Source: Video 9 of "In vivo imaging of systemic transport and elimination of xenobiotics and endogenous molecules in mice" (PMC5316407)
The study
The authors use two-photon microscopy in living, anaesthetised mice to follow fluorescent compounds through the intact liver, kidney and intestine, and measure their signal in different tissue compartments over time.

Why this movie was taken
It is part of the kidney work on transport in proximal and distal tubules. The exposed left kidney of a wild-type male mouse was imaged. TMRE (red), a mitochondrial membrane potential dye, was injected beforehand to show tubule morphology. CLF (cholyl-lysyl-fluorescein, green), a fluorescent bile acid derivative, was given by tail vein at 2.5 mg/kg. Blue is probably a Hoechst nuclear stain; the caption does not say. Single panel. The numbered circles (1-15) appear to be the regions measured in tubule lumina; the frames do not label tubule types. Printed clock 0.00 to 34.50 min; exact injection time not stated. Scale bar 50 µm. 40× water objective.

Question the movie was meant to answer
Where and when does CLF signal appear in the kidney tissue, how does it change over time, and how do individual tubules compare?

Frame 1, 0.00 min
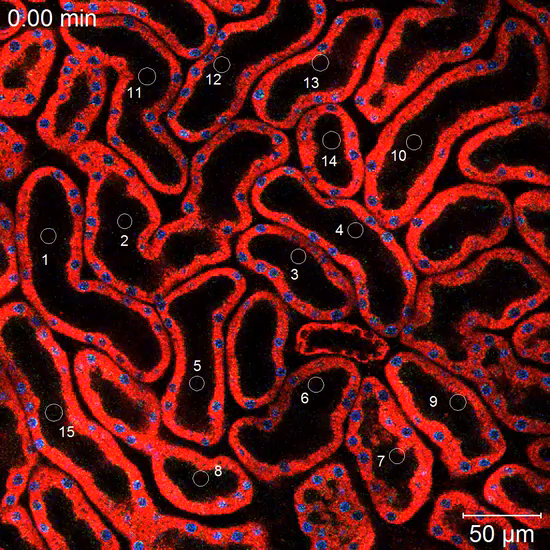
The tubules of the superficial renal cortex are at work here: each is a single layer of epithelial cells around a lumen that carries glomerular filtrate, and blood runs in capillaries through the narrow gaps between them. Most profiles are probably proximal tubules, whose cells burn a great deal of ATP driving sodium and solute reabsorption. Their thick walls load heavily with TMRE, which accumulates in mitochondria according to membrane potential, so the epithelium is energised. Regularly spaced nuclei, probably Hoechst-labelled, and continuous walls suggest it is intact. One small, thin-walled profile between tubules 3 and 6 holds TMRE brightly in patches and may be a distal or collecting segment. The related dye TMRM favours those segments and labels collecting-duct cells unevenly (PMC8988037), but appearance alone cannot settle this.

CLF can reach a lumen by filtration at the glomerulus or by secretion across the tubule cells. Binding to plasma albumin should limit filtration, and liver uptake should compete for the dose. The experiment asks which route dominates, and whether water reabsorption concentrates CLF as fluid moves downstream.

For now, CLF has not arrived: capillary gaps and lumina are nearly dark. The walls already carry a weak CLF-channel signal, slightly stronger relative to TMRE in 7, 8, 9 and 15 than in 1 to 6. It is probably native fluorescence plus spill-over from TMRE and the nuclear stain, and later gains must be judged against it. The lumina stand open, which fits ongoing filtration, although flow itself is not visible.

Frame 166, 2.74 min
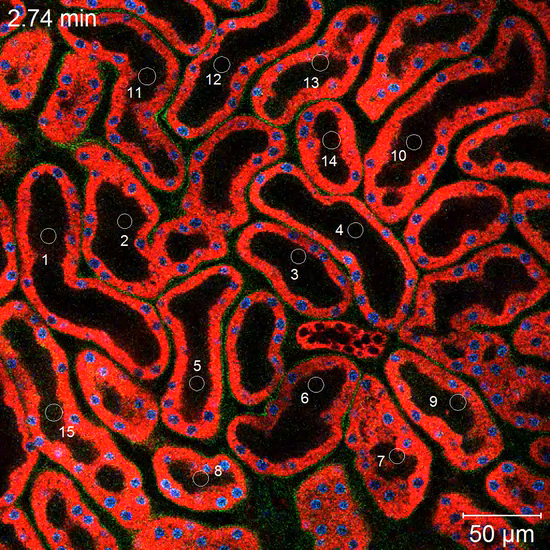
CLF crosses the tissue as a plasma pulse and, within seconds, as filtrate moving from one set of lumina to the next. It reaches the peritubular capillaries at 0.27 min, peaks at 0.33 min and falls to about a sixth of that peak by 2.74 min, probably through mixing and liver uptake; the liver itself is out of view.

The lumina fill in order. CLF appears in 1, 2, 6 and 14 at 0.33 min, in 3, 5 and 11 at 0.40, in 12 at 0.47, in 4 and 13 by about 0.67 and in the profile above 10 by about 0.9 min. That spread over roughly half a minute fits glomerular filtrate flowing down proximal tubules; secretion across the walls would not readily explain it. These lumina hold only about a fifth of the capillary signal and decline with it, so most CLF is probably albumin-bound and unfiltered, and early segments do not concentrate it.

Tubules 8, 15 and then 9 gain CLF later, from about 1 to 2 min, mostly near the cells' apical edge, and keep it while plasma falls. They are probably farther downstream. Lumen 10, the irregular tubule right of 4 and the thin-walled distal or collecting candidate stay almost free of CLF.

Lumina such as 8 and 15 look narrower or broken up, but a shift in focal plane explains this better than swelling. The same shift grazes the candidate's wall, revealing round TMRE-free spaces, probably nuclei lacking the nuclear stain.

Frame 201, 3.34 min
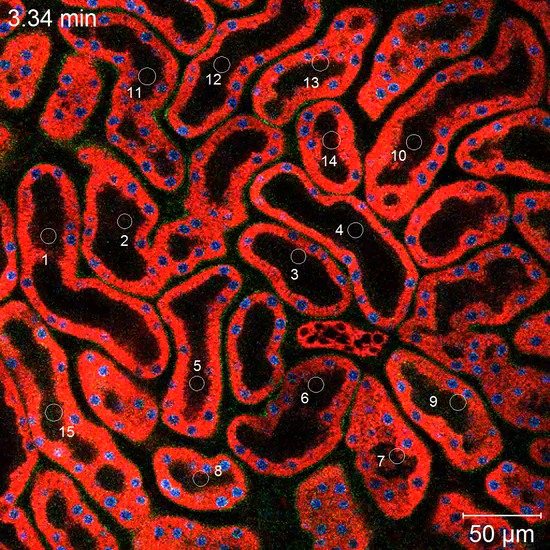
Plasma keeps losing CLF at an undiminished proportional pace. Over these 36 seconds the capillary signal drops by about 30%, a half-time near 1.2 minutes and much the same as over the preceding minute and a half, and the fine CLF lines along the tubules' basal borders thin out, including those between 5 and its neighbour and around 11. The first fall after the peak was steeper and probably reflected mixing, so this steadier phase is probably clearance, with the liver the likely main sink.

The kidney shows no matching new gain in this short time. Lumina hold a faint haze, as in 9 and 15, that does not visibly rise, and no segment in view has concentrated CLF above plasma. The section is drifting into the walls, so small changes in wall signal cannot be judged here.

The epithelium keeps its TMRE, so its mitochondria remain polarised. Lumina closing over in the tubules above 10 and beside 13, where nuclei and wall appear instead, fit continued focal drift rather than collapse, since neighbours such as 3 and 4 stay open.

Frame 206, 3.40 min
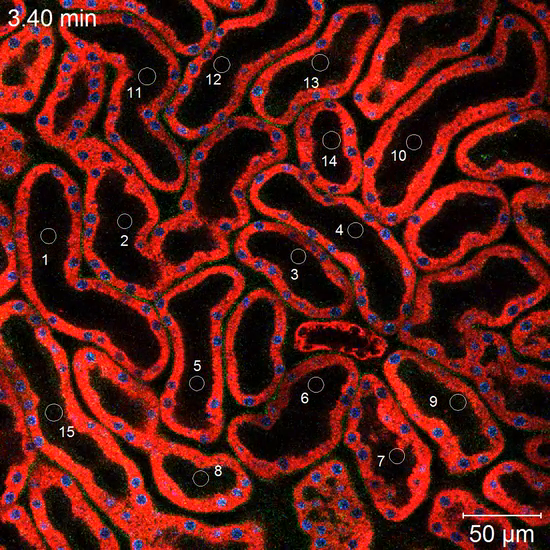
The tubules have not changed physiologically in these few seconds. The optical section has moved, probably deeper and closer to the tubule midlines, so lumina open at once in 11, 13 and the formerly solid profiles beside 11. Epithelia could not remodel that fast in unison, which confirms the earlier reading of focal drift rather than collapse.

This cut shows the epithelium more clearly: a continuous TMRE-loaded layer, still energised, with nuclei mostly lined up within the walls. The thin-walled tubule now shows an open lumen with a scalloped lining. The round spaces seen before were therefore part of a grazed wall, still possibly nuclei or bulging cell surfaces, and it remains a distal or collecting candidate.

The section is now close to the starting one, so CLF can be compared with 0.00 min. Plasma is down to about an eighth of its peak. Lumina 1, 2 and 11 are nearly empty again, and the wall of 1 is back at its starting level. Tubules 8, 9 and 15 keep CLF along their apical edges, and their walls carry roughly 10 to 15% more CLF-channel signal relative to TMRE than at the start. That fits slight apical binding or uptake in later segments while early ones wash clean. No lumen exceeds plasma.

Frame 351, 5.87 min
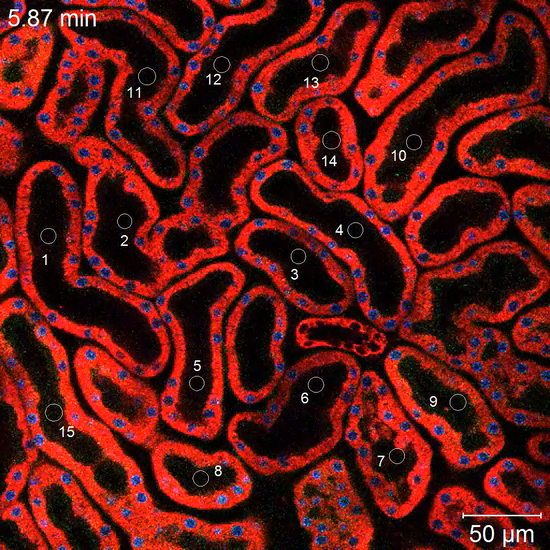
Blood and early tubules are clearing CLF while later tubules go on gaining it. Capillary signal falls from about an eighth to about 4% of its peak by 5.87 min, with a half-time near 1.6 minutes, and the fine CLF lines along the basal borders, clear beside 5 at 3.40 min, are almost gone. Clearance is probably still led by the liver. Lumina 1 to 6 fade with the plasma and are nearly empty.

Other tubules do the opposite. The apical signal rises in 9, 10, the irregular tubule right of 4 and the tubule below 15, holds in 15 and declines in 8. With plasma this low, the haze in several of these tubules exceeds the signal in neighbouring capillaries. Their walls gain too: those of 9 and 15 now carry about a fifth more CLF-channel signal relative to TMRE than at the start, whereas that of 1 does not. They are probably later proximal segments that bind or take up CLF from passing filtrate, perhaps helped by water reabsorption; secretion from blood is less likely to be rising while plasma falls.

The thin-walled distal or collecting candidate still has a dark lumen. TMRE remains strong throughout, so the epithelium stays energised.

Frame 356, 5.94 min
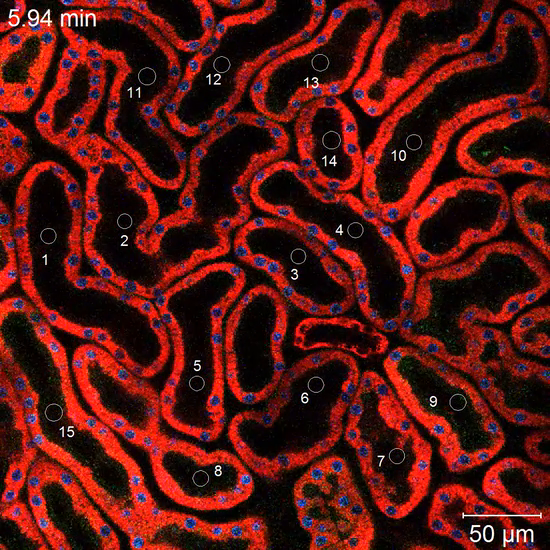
The tubules have not changed physiologically in these four seconds. Another jump in focal plane has instead revealed how they connect. The wall that separated 2 from the small profile beside it now appears only as a short fold, with lumen passing below it, and that profile also opens into the larger tubule above. These three profiles are therefore probably successive bends of one convoluted proximal tubule carrying the same filtrate. Tubule 2 and the larger tubule also filled together during the first pulse, and all three are now nearly free of CLF, as expected if they share fluid. Neighbouring profiles, then, are not always independent nephrons. Likewise, the separate pocket below 15 now merges with its main lumen.

CLF is otherwise where it was: capillary gaps are almost dark, while a faint haze remains in 9, 15 and the irregular tubule right of 4. Because it persists through this new section, it belongs to these tubules and is not a chance feature of one plane. It is stronger near the cells' apical edge than in mid-lumen, which fits CLF held at the cell surface better than freely mixed luminal fluid. The thin-walled distal or collecting candidate is still dark inside, and TMRE retention shows the epithelium remains energised.

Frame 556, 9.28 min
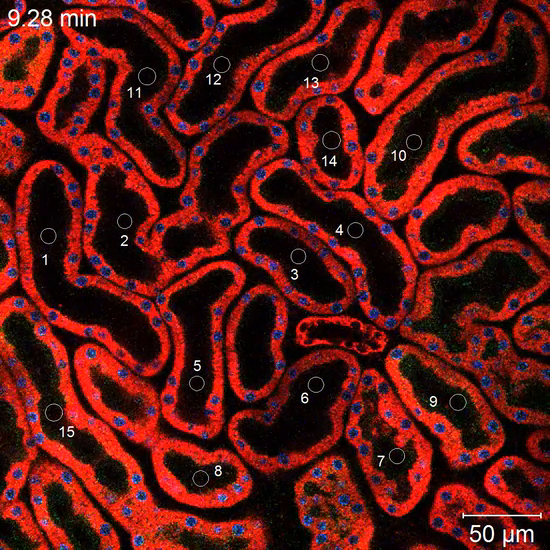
CLF is slowly changing place among the tubules, although plasma is almost empty at about 2% of its peak. Tubules 8 and 15 lose apical signal, 9 slips from its maximum, and 1 to 5 fade close to their starting level. Meanwhile 7, the rounded tubule between 10 and the irregular one right of 4, and, more slightly, 10 and the irregular tubule itself gain signal along their apical edges, with small gains in several of their walls.

Fluid normally crosses a proximal tubule in about a minute or less, so a shift taking minutes cannot be one pulse of filtrate passing. Probably CLF is bound at the apical surface or taken up by the cells, then released and caught again farther along. Tubules would then load and clear in turn as the dye creeps downstream. Different transporter or binding capacity in each segment could give a similar stagger. Fresh filtration contributes little now, with so little CLF left in blood.

The thin-walled distal or collecting candidate remains dark inside, so concentrated CLF has not visibly reached it. Its scalloped lining and the beaded lumen of 15 fit focal drift. TMRE retention shows the epithelium stays energised.

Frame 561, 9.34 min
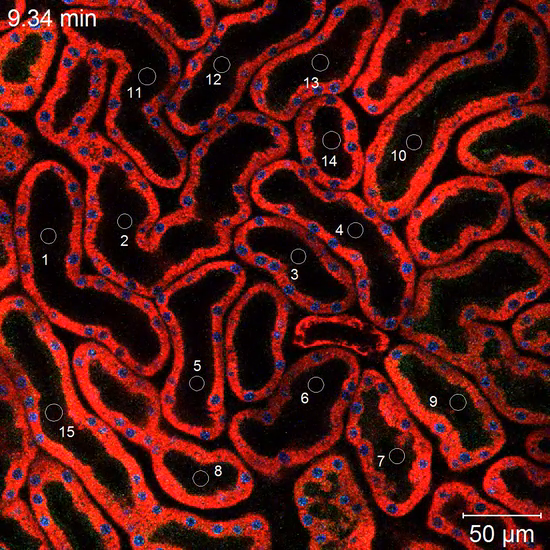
The tubules have not changed physiologically in these four seconds; another step in focal plane has cut them closer to their midlines. The beaded lumen of 15 becomes one continuous channel, and the lumen of 2 runs past the fold into its neighbouring bend again, supporting a single convoluted tubule there. The thin-walled distal or collecting candidate loses most of its scalloping, so that texture came from a grazed wall, and its lumen is still dark.

This cleaner cut shows where the faint CLF haze sits. In 15, and in the irregular tubule right of 4, it lies mostly along the cells' apical edge, while the mid-lumen is darker. CLF is therefore probably held in or just above the brush border, or just beneath it, and needs no constant resupply by filtration. Native fluorescence alone cannot explain it, because these edges are brighter than at 0.00 min while those of 1 to 5 are back near their starting level. Another fluorescent bile acid, NBD-taurocholate, also gathered at the luminal face of mouse tubule cells before entering some of them (PMC11579514). Capillary gaps stay dark, and TMRE shows the epithelium is energised.

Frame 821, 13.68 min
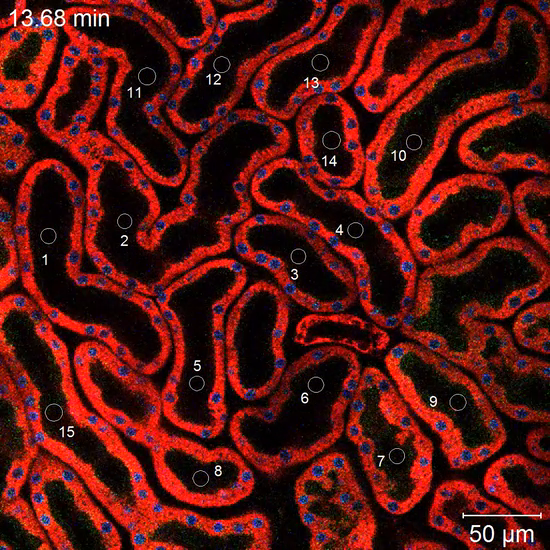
The slow redistribution of CLF continues in a kidney that receives almost none from blood. Over more than four minutes, 7 and the rounded tubule between 10 and the irregular one right of 4 gain apical signal, and their walls gain about a tenth in CLF-channel signal relative to TMRE. The irregular tubule and 10 gain less. Over the same time 8 and 15 keep fading, 9 slips slightly, and 1 to 5 stay nearly empty, with unchanged walls. The capillary gaps remain dark.

Opposite trends in neighbouring tubules rule out focus or bleaching as a common cause and show that the haze is retained CLF being gained or lost cell by cell, over a stable native background. Apical binding followed by uptake fits best. The uptake carrier is unknown: CLF is reported to be carried by OATPs and MRP2 but not by the apical bile acid carrier ASBT (PMC11579514). Basolateral uptake is also possible, but it would have to draw on nearly empty plasma.

The thin-walled distal or collecting candidate is still dark inside, so no concentrated CLF is visible downstream. TMRE retention shows the mitochondria remain polarised.

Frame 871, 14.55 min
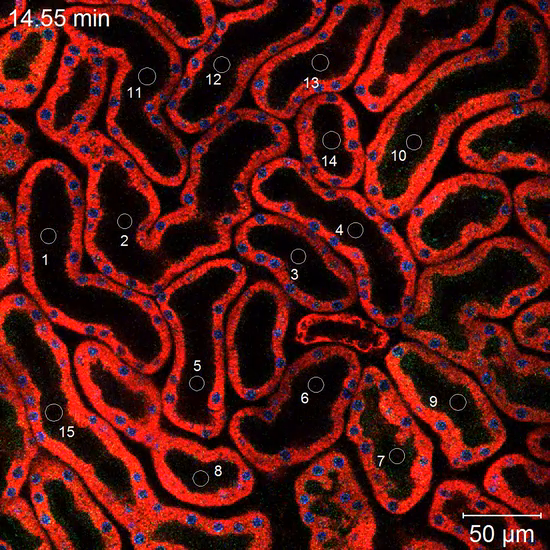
The kidney's handling of CLF does not visibly change over these 52 seconds, which is too short for its slow movement between tubules to show. The peritubular capillary gaps stay dark, and faint haze persists in 7, 9, 10, 15 and the irregular tubule right of 4, so there is no new wave of filtration. The thin-walled distal or collecting candidate also remains dark inside, although filtrate normally reaches the distal nephron within a few minutes.

The epithelia offer a clue to why the tubules differ. Hazy 7, 9 and 15 have thicker walls around narrower lumina, whereas nearly empty 1, 2 and 5 have thinner walls around wide ones. With their late arrival of CLF, this suggests a segment difference: the hazy profiles are probably later proximal stretches whose cells can hold CLF. Oblique sectioning can also thicken walls, so this is tentative. TMRE retention shows both groups remain energised.

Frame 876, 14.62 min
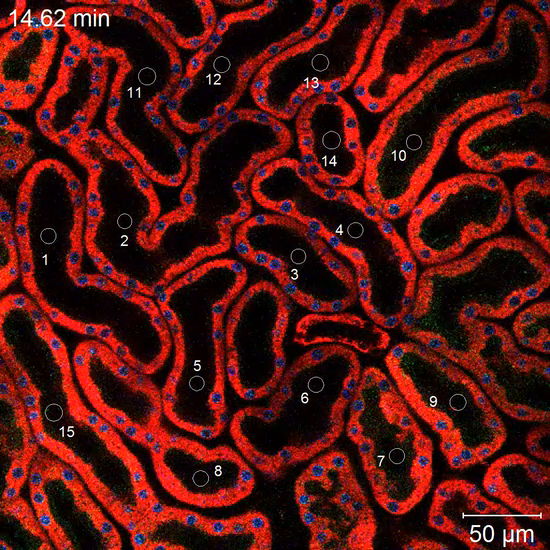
The kidney's handling of CLF does not change in these four seconds; a small step in focal plane accounts for what differs. Individual nuclei swap in and out of the walls of 1 and 2 while the tubule outlines barely move, and the solid cap of epithelium above 2 thins around a small dim patch. Tubule 2 probably bends out of the plane there. The thin-walled distal or collecting candidate has a smoother lining, and its lumen is still dark.

The new section tests the link between wall thickness and haze. Tubules 7, 9 and 15 stay thick-walled and hazy, so oblique cutting alone is less likely to explain them. Thick-walled 8 is now nearly dark, but it held CLF in the first minutes and has since cleared it, so it belongs with the loading tubules at a later stage of the same process. Tubule 10 is hazy with a wide lumen and fairly thin walls, so wall thickness remains an imperfect guide to segment. Capillary gaps remain dark, and TMRE retention shows the epithelium is still energised.

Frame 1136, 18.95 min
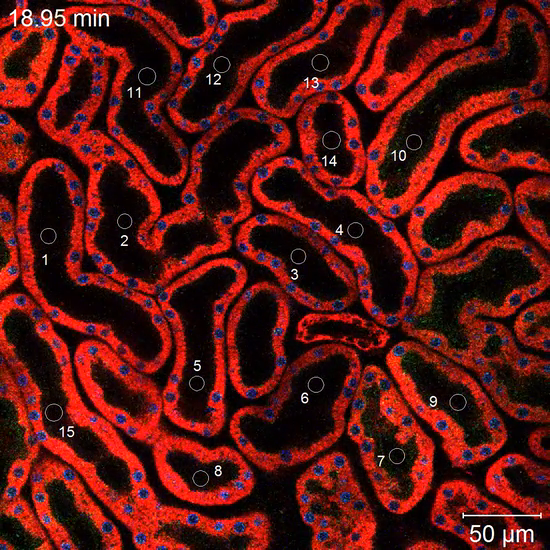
CLF continues its slow move between tubules, with no new delivery from blood. Over these four minutes, 7 and the rounded tubule between 10 and the irregular one right of 4 still gain apical signal, and the wall of 7 gains several per cent relative to TMRE. Tubule 10 and the irregular tubule level off, while 9 and 15 decline. The peritubular capillary gaps stay dark and 1 to 5 stay nearly empty.

Tubules are therefore at different stages of one process: 8 has largely cleared, 15 is clearing, 10 and the irregular tubule are near their maximum, and 7 is still filling. Retained CLF moving through or along the cells explains this; steady native fluorescence does not. The movie cannot show whether clearing cells return CLF to the lumen, pass it to the blood or degrade its fluorescence.

The lower lumen of 15 gradually narrows and breaks into pockets, while 1 and 5 beside it stay open. Slow focal drift probably grazes its wall, as before, because the thin-walled distal or collecting candidate becomes scalloped again over the same period. Its lumen remains dark, and TMRE retention shows that the epithelium is still energised.

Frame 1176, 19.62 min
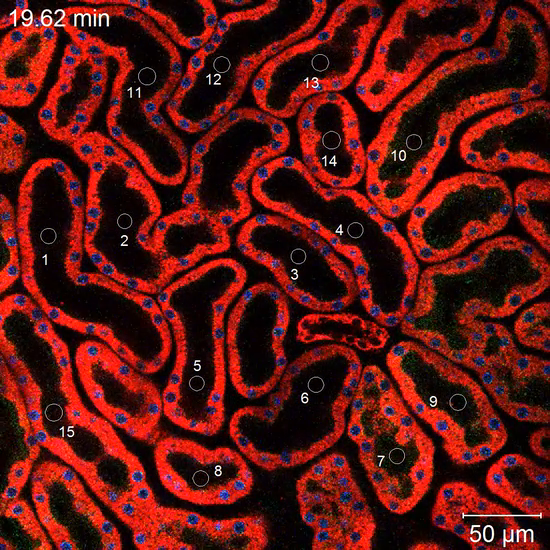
The kidney's handling of CLF does not visibly change over these 40 seconds. The peritubular capillary gaps stay dark, 1 to 5 stay nearly empty, and the faint haze of retained CLF in 7, 9, 10 and the irregular tubule right of 4 holds steady; its slow gains and losses take minutes to show.

The epithelium appears to close in at several places, but gradual focal drift explains this better than contraction or obstruction. The lower lumen of 15 divides into small pockets, wall now separates 2 from its neighbouring bend again, and the lumen of 13 narrows, all while 1 and 5 stay wide. Blocked outflow would be expected to widen the lumen upstream, and none visibly distends. The thin-walled distal or collecting candidate also becomes more scalloped, as when its wall was grazed before, with no CLF inside. TMRE retention shows the mitochondria remain polarised.

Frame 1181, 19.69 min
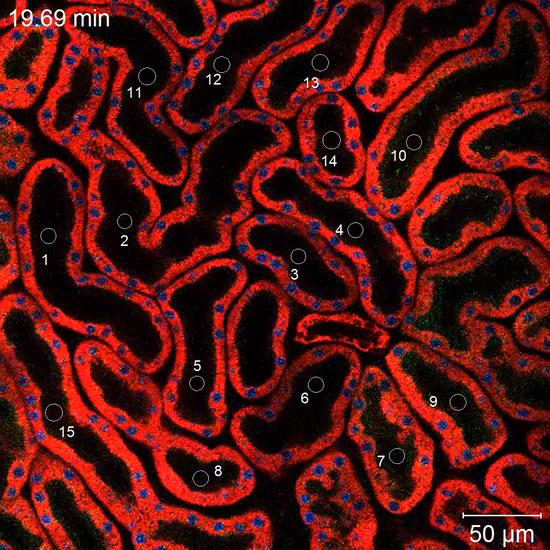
The tubules have not changed physiologically in these four seconds; a step in focal plane, probably a refocus, has undone the apparent closing. The pockets of 15 rejoin into one continuous channel, and the thin-walled distal or collecting candidate loses its scallops to show an open lumen. Many nuclei in the walls of 3 and 5 are replaced by others, so the section has probably moved by about a nucleus's depth. Reopening everywhere at once rules against contraction or obstruction in 15.

Tubule 2 again opens into its neighbouring bend, and that bend into the larger tubule above. Seeing this link return supports one convoluted proximal tubule, and all three stretches are still nearly free of CLF.

The faint haze of retained CLF stays with the same tubules, 7, 9, 10 and the irregular one right of 4, in the new section, so it belongs to those segments. Capillary gaps and the distal or collecting candidate's lumen stay dark, and TMRE shows the epithelium is energised.

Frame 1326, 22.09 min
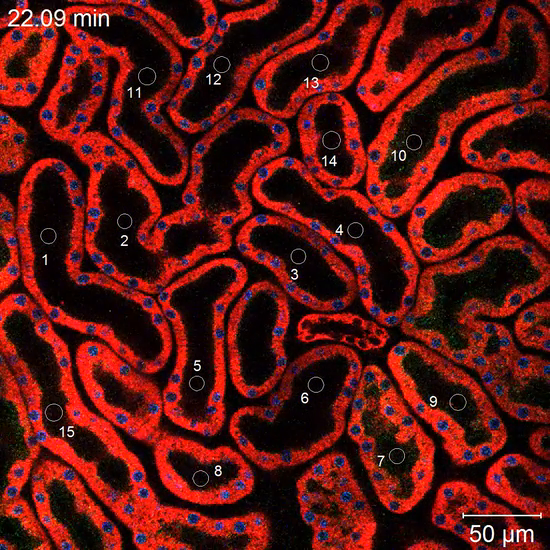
The kidney's handling of CLF changes little over these 2.4 minutes. The peritubular capillary gaps stay dark and 1 to 5 remain nearly empty. The haze in 7 is now about as strong as it has been, 10 and the irregular tubule right of 4 stay on a plateau, and any loss from 9 is slight. There is no sign of new filtration or of concentration in any lumen; the late-loading tubules simply hold their CLF.

Epithelium gradually closes over the links between 2, its neighbouring bend and the larger tubule above, and over part of the lower end of 10. Round TMRE-free spaces return in the thin-walled distal or collecting candidate. The same pattern built up slowly before and vanished at the last refocus, so the tissue is probably drifting again relative to the focal plane, while the connections themselves persist. The candidate shows no CLF inside. TMRE retention across the epithelium indicates that its mitochondria are still polarised.

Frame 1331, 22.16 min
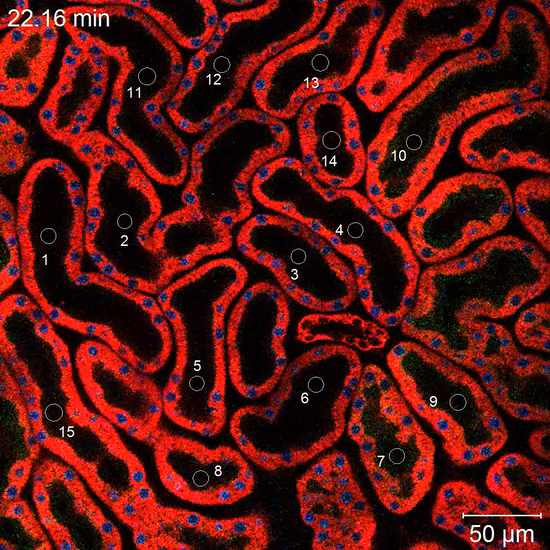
The tubules have not changed physiologically in these four seconds; a small step in focal plane accounts for what differs. A few nuclei in the walls of 7 and 9 fade or shift while the tubule outlines hold. The lower pocket of 10 connects more openly with its main lumen, and a small lumen in the epithelium beside 9 looks slightly larger.

Unlike the refocus at 19.69 min, this step does not undo the drift completely: the passage between 2 and its neighbouring bend is still narrowed by wall, and the thin-walled distal or collecting candidate keeps round TMRE-free spaces.

The faint haze of retained CLF in 7, 9, 10 and the irregular tubule right of 4 persists in this slightly different section. Capillary gaps and 1 to 5 stay nearly dark, so no new CLF delivery is visible, and TMRE retention shows the epithelium remains energised.

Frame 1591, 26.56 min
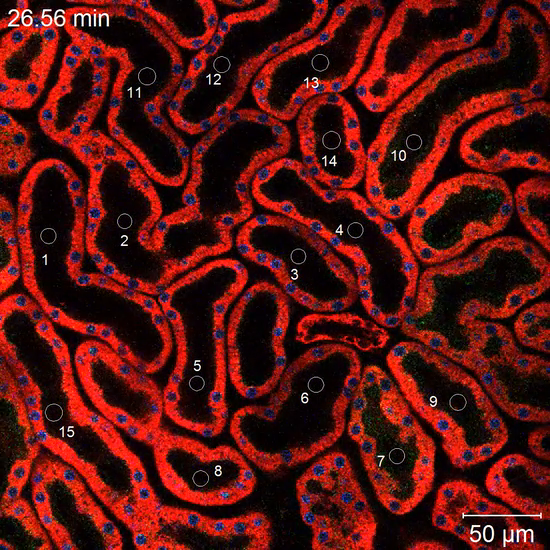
The later tubules now begin to give up their CLF, while those that loaded last hold on to it. Over these 4.4 minutes the apical signal declines in 9, 10, the irregular tubule right of 4 and the tubule below 15, whereas 7 and the rounded tubule between 10 and the irregular one stay near their maximum. The peritubular capillary gaps stay dark and 1 to 5 remain nearly empty, so the loss is not matched by any visible return to blood or to early lumina. Washout with the urine, export into capillaries below detection, or loss of fluorescence inside the cells could each account for it. The thin-walled distal or collecting candidate shows no CLF inside.

The lower pockets of 15 rejoin into one channel by about 24.4 min and stay joined, while the candidate's lumen opens and loses many of its round TMRE-free spaces. Both changes reverse the earlier drift, so the section has probably moved back toward these tubules' midlines, with no real relaxation or relief of obstruction.

TMRE looks a few per cent weaker in walls such as those around 6 and 12, but neighbours such as 8 and 14 stay bright. The new section could explain this, so it is not evidence of mitochondrial depolarisation, and the epithelium still appears energised.

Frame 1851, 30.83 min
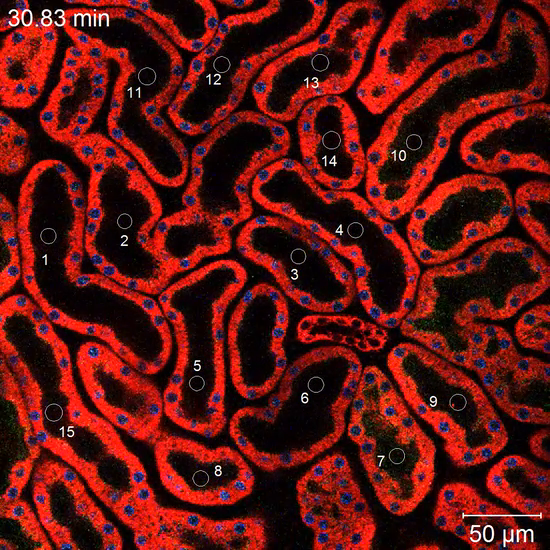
CLF keeps draining slowly from most of the tubules that held it. The apical signal slips further in 9, 10 and the irregular tubule right of 4, while 7 stays close to its maximum. The peritubular capillary gaps stay dark and 1 to 5 remain nearly empty, so no new CLF is arriving.

The link between 2 and its neighbouring bend narrows by about 28.7 min, reopens by 29.4 min and is closed off by wall at 30.83 min, when 15 is again broken into pockets. This back-and-forth fits drift and refocusing rather than tubule contraction. TMRE around 6 and 12 looks stronger again, supporting a section effect behind its earlier dimming and not depolarisation.

The thin-walled distal or collecting candidate now shows a cluster of round, nucleus-sized spaces, each ringed by TMRE-rich cytoplasm. That favours unstained nuclei in a grazed wall over bulging cell surfaces. Perhaps these cells take up or retain the nuclear dye differently. No CLF is visible inside this segment.

